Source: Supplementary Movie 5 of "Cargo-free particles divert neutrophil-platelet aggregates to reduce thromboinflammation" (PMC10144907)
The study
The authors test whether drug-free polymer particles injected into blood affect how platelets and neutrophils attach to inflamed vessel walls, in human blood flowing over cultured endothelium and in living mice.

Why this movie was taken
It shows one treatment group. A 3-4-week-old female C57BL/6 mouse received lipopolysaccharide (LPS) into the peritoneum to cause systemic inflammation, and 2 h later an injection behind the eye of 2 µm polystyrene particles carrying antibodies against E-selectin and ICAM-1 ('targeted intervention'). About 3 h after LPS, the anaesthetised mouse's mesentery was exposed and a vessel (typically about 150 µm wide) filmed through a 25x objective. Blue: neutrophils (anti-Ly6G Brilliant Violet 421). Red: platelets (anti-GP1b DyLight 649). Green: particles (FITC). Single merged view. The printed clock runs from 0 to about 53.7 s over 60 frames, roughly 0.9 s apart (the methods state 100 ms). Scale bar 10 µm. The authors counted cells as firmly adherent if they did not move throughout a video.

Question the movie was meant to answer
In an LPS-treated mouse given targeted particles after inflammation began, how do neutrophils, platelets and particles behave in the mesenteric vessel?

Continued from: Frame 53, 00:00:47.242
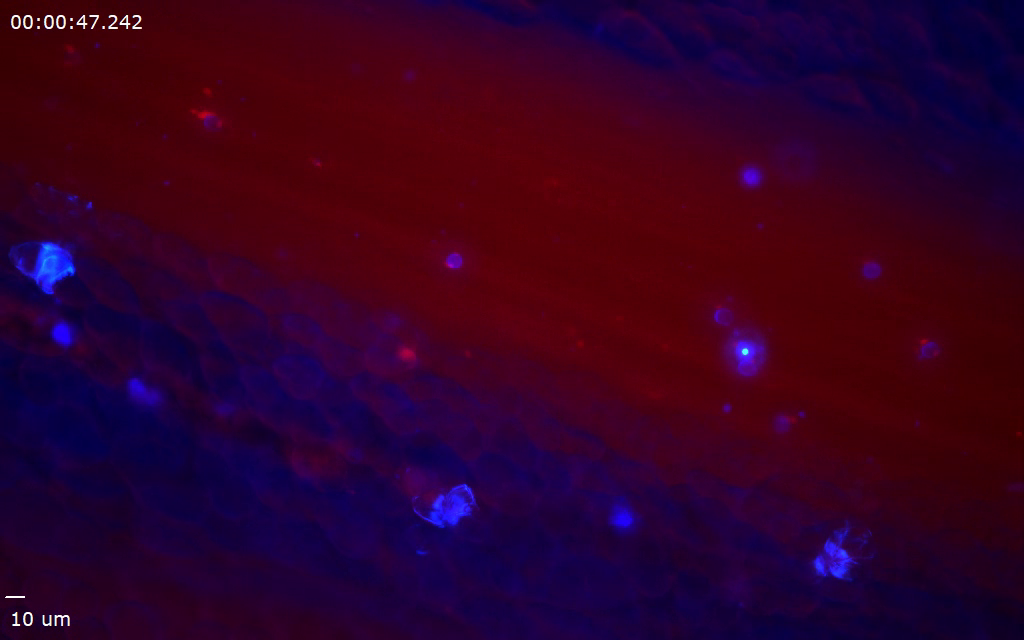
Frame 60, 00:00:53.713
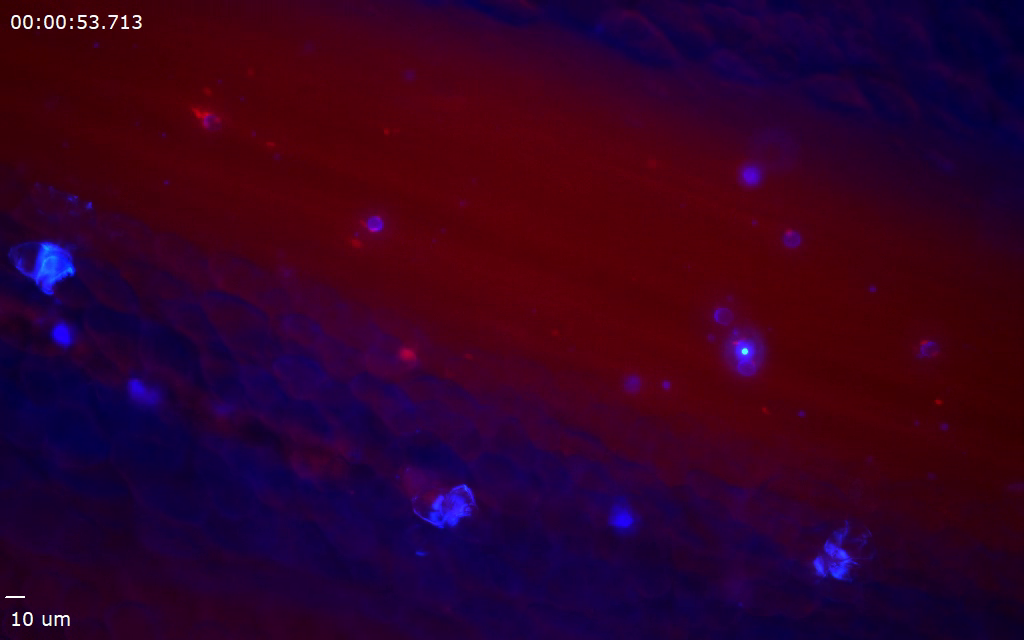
The inflamed wall ends the movie as it began, holding a few neutrophils while the visible rollers move on unarrested. The first averages about 7 µm/s, and its GP1b signal stays with it while shifting around its rim, as a platelet carried by a turning cell might. The second creeps at roughly 2 µm/s, out of focus, and draws alongside the held far-wall neutrophil; the third slows from 7–9 to 4–6 µm/s. The fourth leaves the near-wall platelet spots and accelerates to 14–18 µm/s. It catches the small Ly6G-labelled body, which speeds up from about 3 to 10 µm/s for two steps, moving roughly 20 µm with it, then falls back to 3 µm/s as the cell rolls on. The two probably touched, and the roller dragged it off its bonds briefly.

The particle-bearing neutrophil, its neighbour, the cell upstream and the far-wall neutrophil have held for the whole movie, meeting the authors' criterion for firm adhesion. The downstream platelet–neutrophil body has held too, and its GP1b patch keeps enlarging, so platelets are probably accumulating on it, though no thrombus has formed. With one obvious particle and no untreated vessel here, this movie alone cannot show that particles limited arrest.

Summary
Three hours after LPS, this mesenteric vessel wall sorts neutrophils by bond strength. Selectin bonds that break and reform let cells roll; β2 integrins gripping ICAM-1 would normally stop them. The particles' antibodies target E-selectin and ICAM-1.

Four Ly6G-positive neutrophils keep their places from 0 to 53.7 s: the particle-bearing cell, its neighbour, one upstream and one near the far wall. A downstream, weakly Ly6G-positive cell with platelets and a near-wall platelet cluster also hold. A neutrophil that enters by 3.6 s rolls at a varying 1–30 µm/s, passes the particle-bearing cell by 19 s and is still moving at the end. A second rolls near the far wall from the start, out of focus until about 23 s; others enter at about 34 and 38 s, and none arrests. Faint, cell-sized bodies with GP1b spots on their rims, probably leukocytes carrying platelets, also roll through; one brushes the downstream held cell at 34–37 s and leaves. Continued rolling suggests that some selectin ligand stays accessible and that integrin grip is too weak or brief to stop these cells. No molecule was tested here.

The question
The movie answers partly. Neutrophils were sparse: a few stayed firmly adherent while others rolled without arrest. Platelets moved singly, in small clusters or as passengers on rolling cells, a few stayed near the wall or with held neutrophils, and none built a thrombus. The one obvious particle stayed beside a Ly6G-positive cell, but its binding partner is unresolved.

Frames at 0, 13.6, 32.7 and 53.7 s show the held cells; 13.6, 23.6, 32.7 and 53.7 s trace the first roller. The paper's other movies help: its LPS-only vessel holds more neutrophils, several with large platelet clusters, while its non-LPS vessel holds none, although many neutrophils roll through at tens of µm/s. Rolling alone therefore does not report LPS; surgical exposure can cause it through P-selectin (PMC4396399), whereas slow rolling in TNF-α-treated mouse venules needs E-selectin and β2 integrins (PMC4411303). One vessel per group still cannot show that particles reduced adhesion. Frames about 0.9 s apart also miss fast cells.

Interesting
First, the downstream held cell gathers platelets: in similar focus its GP1b patch grows about fivefold, from roughly 16 µm² near 4 s to 80 µm² after 47 s, and draws out downstream, while the near-wall cluster gains little and the held upstream cell gains none by the end. P-selectin and PSGL-1 may hold the platelets. Confidence is moderate to high for growth, low for mechanism. Confocal z-stacks with P-selectin or PSGL-1 blockade would test it.

Second, the first roller repeatedly brakes and speeds up, and passes a held neutrophil without capture. Ligand may be patchy, perhaps from particle masking, or shear may vary. Confidence is high for the uneven speed, low for its cause. Faster imaging with non-blocking labels for P-selectin, E-selectin and ICAM-1, plus flow tracers, could map speed onto ligand.

Third, platelets ride on rolling cells: the first roller keeps GP1b signal at its shifting rim even when nearly paused, and at least three Ly6G-faint rolling bodies carry several GP1b spots. Confidence is moderate to high for carriage, low for the identity of the faint cells. A monocyte label with simultaneous two-channel imaging would identify them; comparing rollers with and without platelets, before and after P-selectin blockade, would test whether platelets alter rolling.

